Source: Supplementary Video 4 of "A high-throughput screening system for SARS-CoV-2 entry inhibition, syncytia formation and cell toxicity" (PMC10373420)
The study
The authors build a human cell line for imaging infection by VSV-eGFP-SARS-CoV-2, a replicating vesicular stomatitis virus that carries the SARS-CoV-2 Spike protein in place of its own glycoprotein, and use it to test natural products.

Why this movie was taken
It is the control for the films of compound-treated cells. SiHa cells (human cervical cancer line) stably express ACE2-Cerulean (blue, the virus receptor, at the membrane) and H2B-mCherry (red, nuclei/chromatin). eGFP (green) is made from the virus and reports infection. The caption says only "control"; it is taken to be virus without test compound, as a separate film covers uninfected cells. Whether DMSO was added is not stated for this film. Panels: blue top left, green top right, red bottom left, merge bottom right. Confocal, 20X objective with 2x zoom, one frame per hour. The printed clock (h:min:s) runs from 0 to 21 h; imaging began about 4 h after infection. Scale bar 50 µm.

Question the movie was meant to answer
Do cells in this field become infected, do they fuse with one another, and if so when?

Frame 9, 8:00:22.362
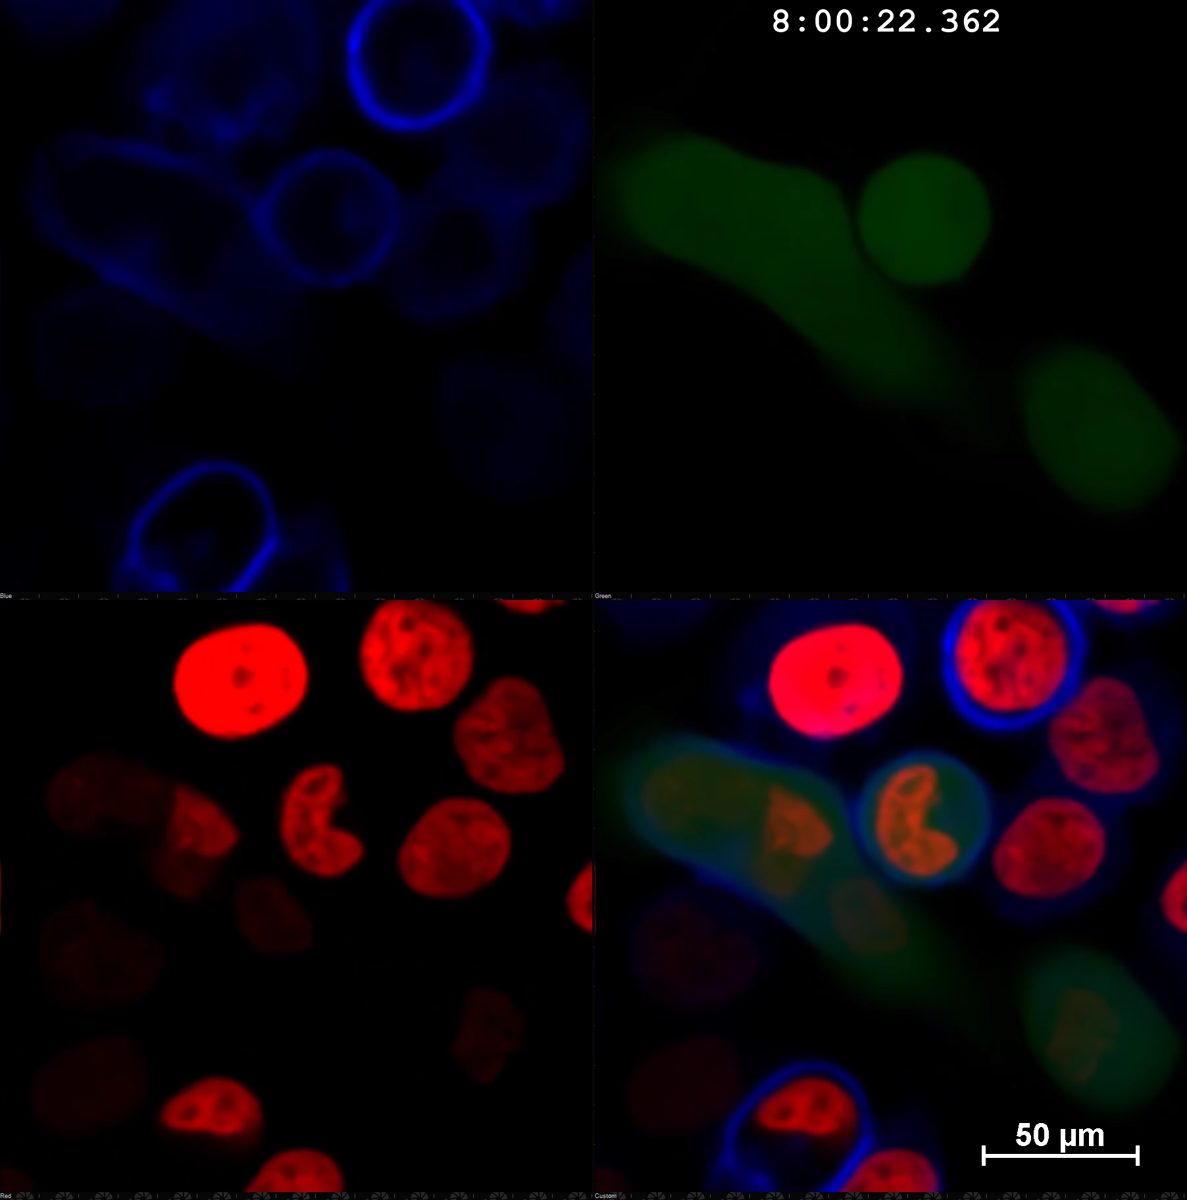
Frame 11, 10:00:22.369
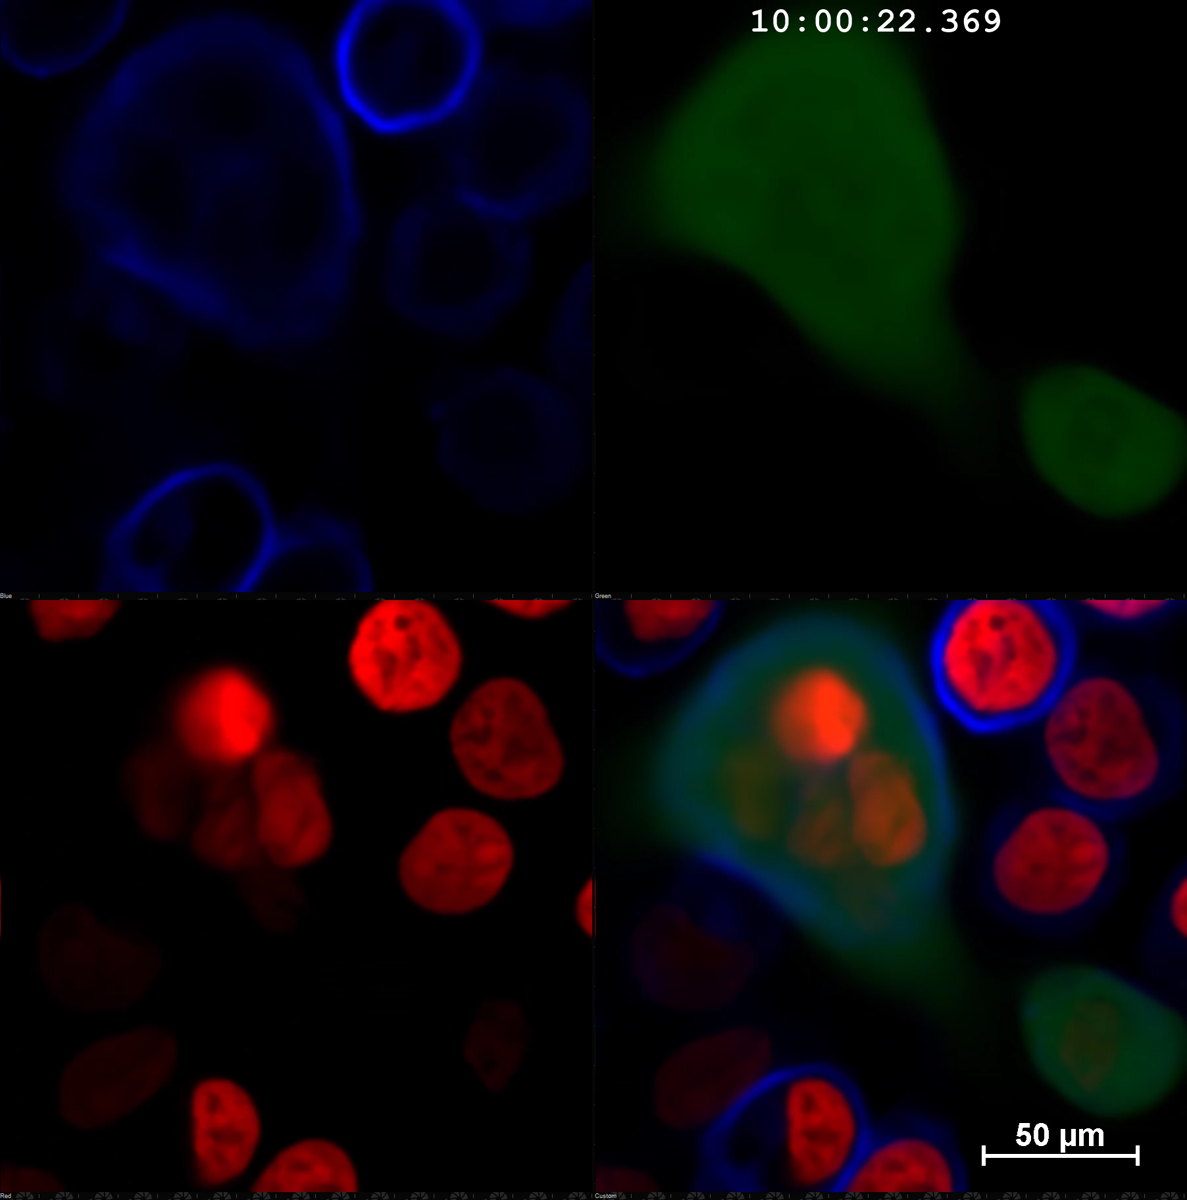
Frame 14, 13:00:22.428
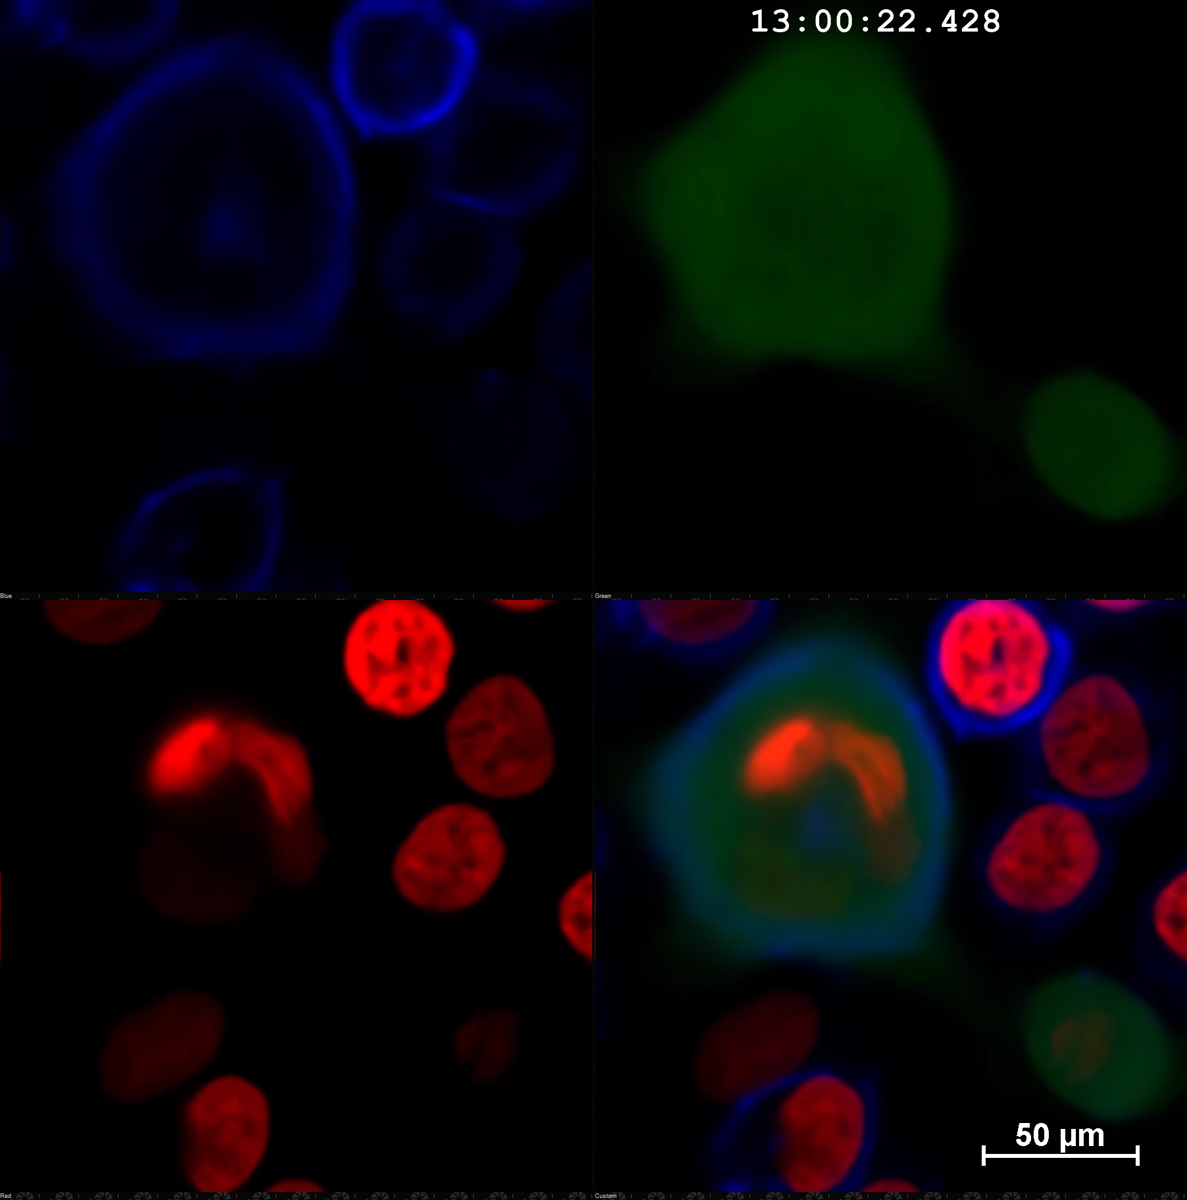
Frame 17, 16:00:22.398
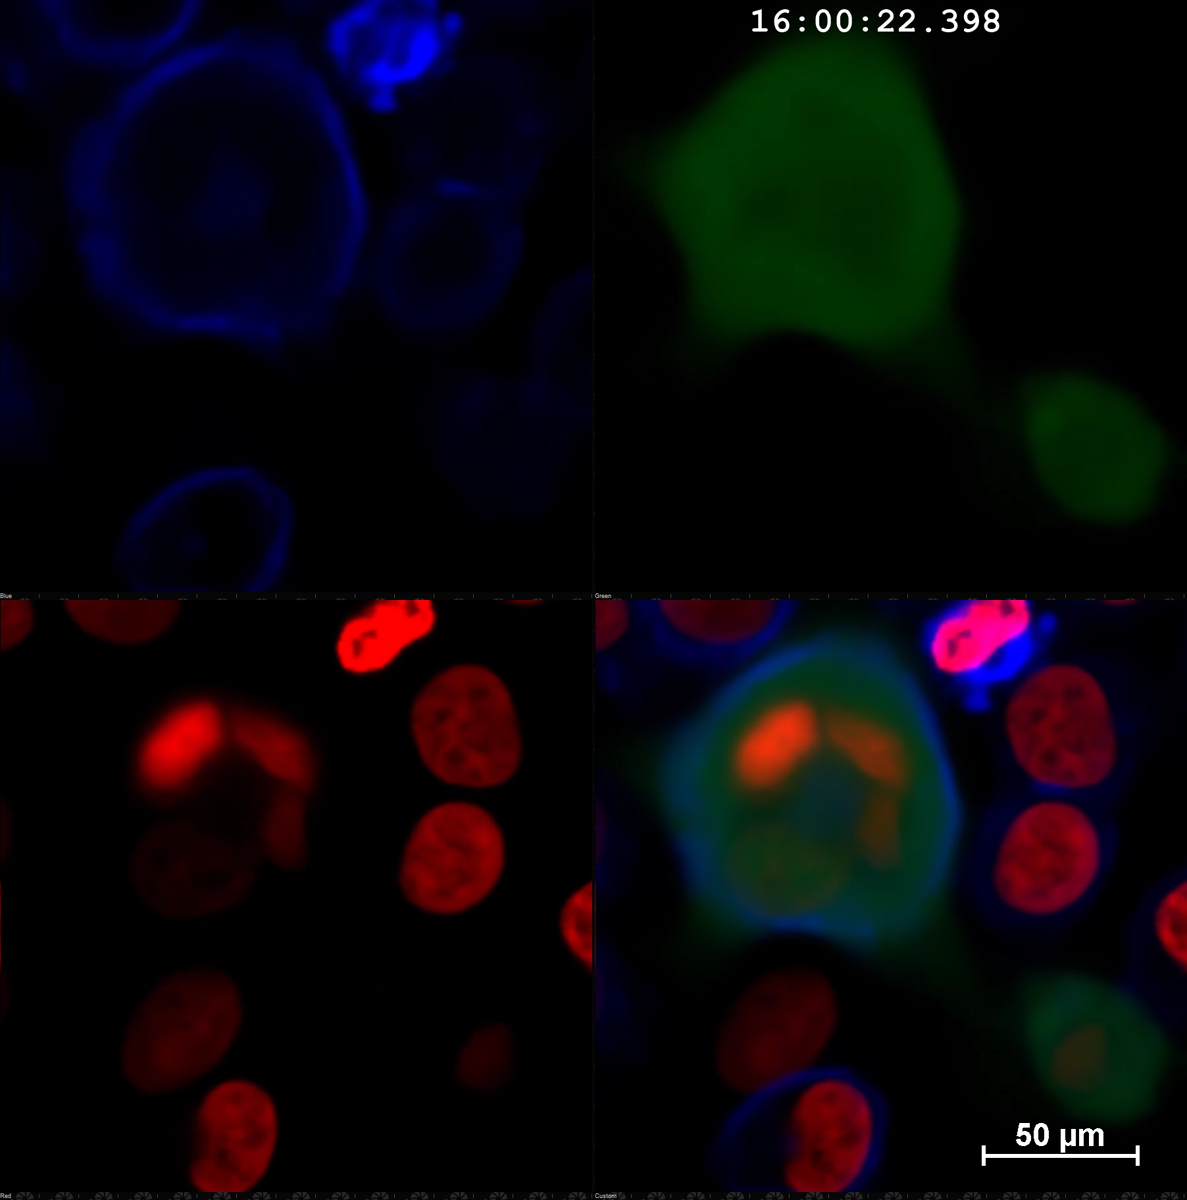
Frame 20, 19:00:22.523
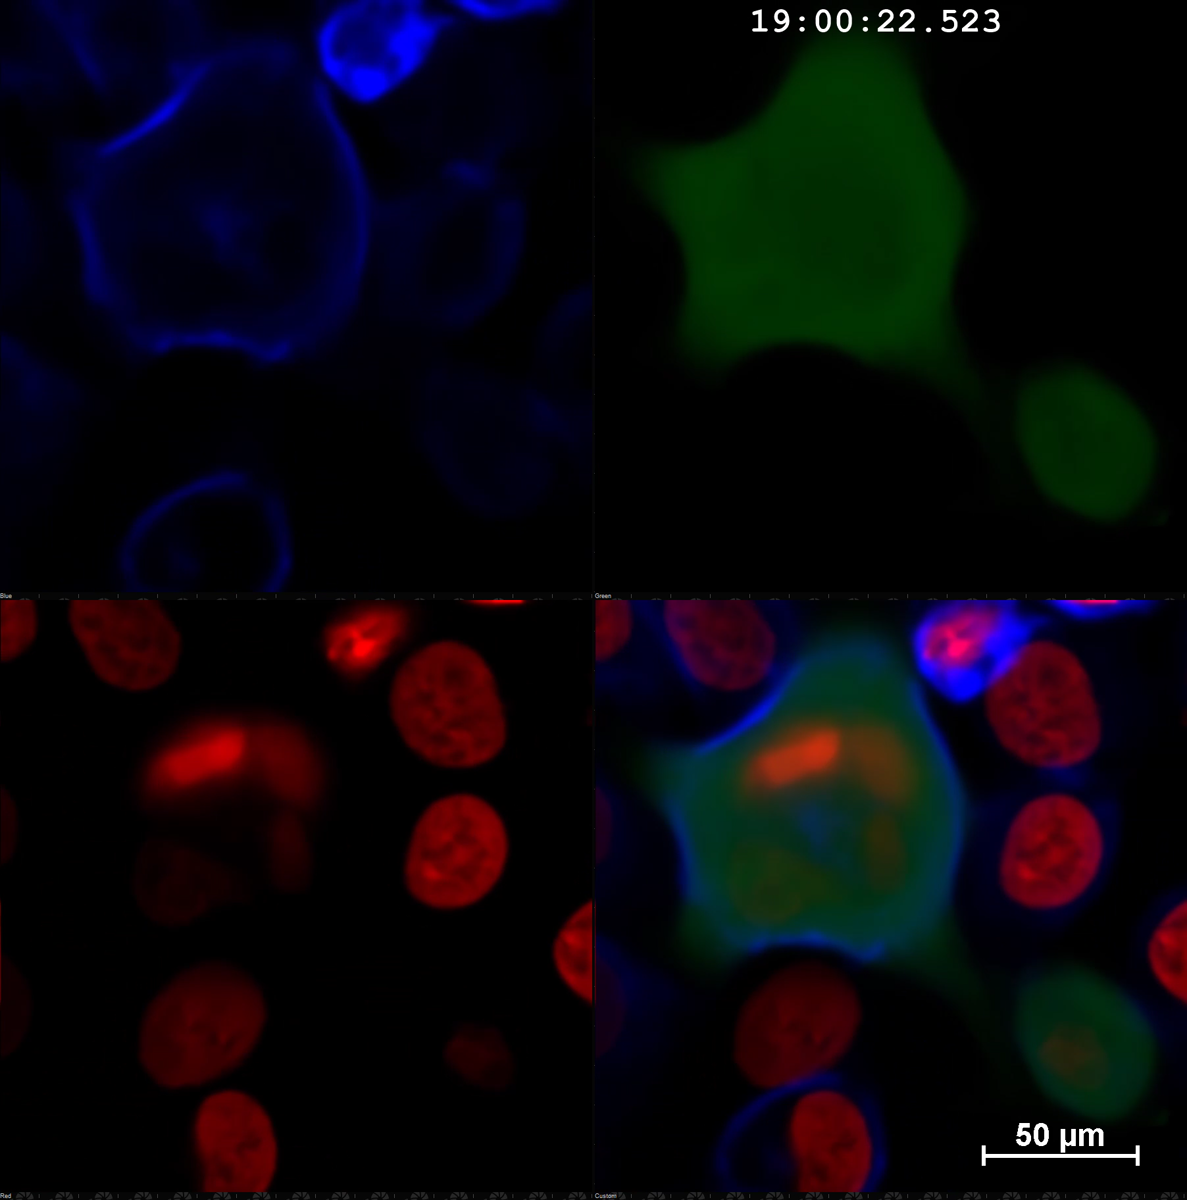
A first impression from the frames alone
A sister of a fused cell stays separate for about 13 h but may remain joined by a narrow cytoplasmic thread. Seen: after the 7 h division one daughter probably enters the syncytium, while the other keeps its outline and single dim nucleus to 21 h. Its eGFP rises in step with the syncytium and then levels off with it; an eGFP neck points between them and becomes plainer late, when the daughter turns teardrop-shaped. Inference: a retained division bridge could make this cell a semi-connected outpost that shares small proteins but not nuclei. If so, viral protein or RNP spread could use mitotic bridges as well as Spike fusion. Similar viral expression in two separate cells and a pulling adhesion are real alternatives.

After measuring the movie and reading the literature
Infected daughter cell stays outside the fused mass
In one film, one of two infected daughter cells appears to have joined a fused multi-nucleus mass within an hour of division while the other stayed separate for 13 hours; the faint green "neck" between them is broad and blurred, and whether the two were still joined was not tested.

What would decide this claim - bleaching one body, a z-stack, a midbody marker - cannot be done on this film. Cytoplasmic continuity is therefore untested, and everything below rests on one sister pair.

An infected cell divides at 7 h; its daughters start about equal in eGFP (17 and 14 levels). An hour later the left one is gone and a similar small dim nucleus lies in the new syncytium, so it very probably fused. The right one keeps its own outline and single nucleus in 14 of 14 later frames. This part holds.

The neck is real signal, peaking at 4-11 levels toward the syncytium against 0-1 on the free upper-right side. But it is a blur about 16-41 µm wide, dimmest next to the daughter at 4-12 levels while the bodies are 30-48. Other arms of the syncytium, with no infected partner, carry 4-11 levels. I read it as a spread, out-of-focus arm ending near or under the daughter. The 'narrow thread' look is thus called an artefact of defocus; the cell and the arm are real.

Matching eGFP does not show sharing: two unfused cells in the field rose as fast. Later the daughter stays at 36-39 while the syncytium reaches 48.

Several results go against me. The neck is the brightest arm in 10 of 10 frames (11-15 levels). The daughter quickly reached 0.87-1.00 of the syncytium's level, as sharing would predict, whereas in Video 2 unfused neighbours stay far dimmer than the syncytium. ACE2 on the neck-facing rim beats the away rim in 8 of 10 frames but falls below the cell's interior in 4 of 10, so a closed membrane is suggested, not shown. Another unfused cell dimmed from 61 to 49 as its neighbour fused, which may be leakage, shape or focus. Covariation was inconclusive (r = 0.39, n = 11).

No lasting thread appears in 5 opened films, of which 3 are informative. Unfused infected cells beside a syncytium occur in 2 of those 3, and Video 6 has one sister pair that stays apart 3-4 h, then fuses.

The passages and time-lapse figures I read give syncytium formation and timing only. Nearest opened work is GFP exchange between bridged ES sisters, proved by bleaching, and SARS-CoV-2 in nanotubes. I hold separate cells with an overlapping arm at about 75%; the bridge as a semi-connected outpost at about 6%.

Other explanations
1. Retained mitotic bridge, still open (about 8%). For: position, sisterhood, fusion within an hour of anaphase when a bridge may still be open, near-equal eGFP at 8-10 h, and R's fall when L fused. Against: no thin in-plane structure, broad haze, late divergence. Untested: no marker or bleaching.
2. Closed tether or retraction fibre, adhesion without continuity (about 12%). For: the syncytium becomes star-shaped with several arms, and the neck is the brightest. Against: no distinct fibre resolved.
3. Small Spike-made pore or nanotube (about 5%). For: both bodies infected and ACE2-positive. Against: in Videos 2, 6 and 8 visible fusions merge bodies within hours, though a pore that failed to widen would not be seen.
4. Pure optical blur or compression with no cell material. Rejected as the whole story: at the same distance D's free upper-right edge has 0-1 levels.

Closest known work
Nearest, opened: PMC7594744. Mouse ES sister cells stay joined after division and exchange cytoplasmic GFP, shown by photobleaching with tubulin marking the bridge. Same: sisters, GFP, bridge idea. Differs: uninfected, no syncytium, and directly tested. Left as new here: only the untested idea that one sister is fused into a viral syncytium while the bridge persists.
Opened: PMC9299553. SARS-CoV-2 spreads through tunnelling nanotubes. Same: thin links carrying virus. Differs: actin-rich tubes between distant cells, Vero/neuronal co-culture, confocal and cryo-EM.
Not opened (search entry only): PMC10904554, review of nanotubes in virus spread; PMC8104966, Spike/ACE2 contacts starting fusion. Searches on virus and abscission or daughter cells gave no direct match, in an open-access index only.

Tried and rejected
Hourly eGFP co-variation as a coupling test: r = 0.39, n = 11, inconclusive, and no known-connected pair was available as a positive control. Rise rate: does not discriminate. ACE2 rim as a membrane test: mixed (above the away rim in 8 of 10 frames, above the interior in 6 of 10). R's drop as L fused: left open, one case. Automatic segmentation merged both daughters at low threshold; replaced by hand-placed regions. Neck widths at 10 px wrap around D's halo and were not used. eGFP is not saturated (at most about 60 of 255), but low levels are coarsely quantised by compression. The neck width is itself enlarged by defocus, so it cannot measure an out-of-plane thread.

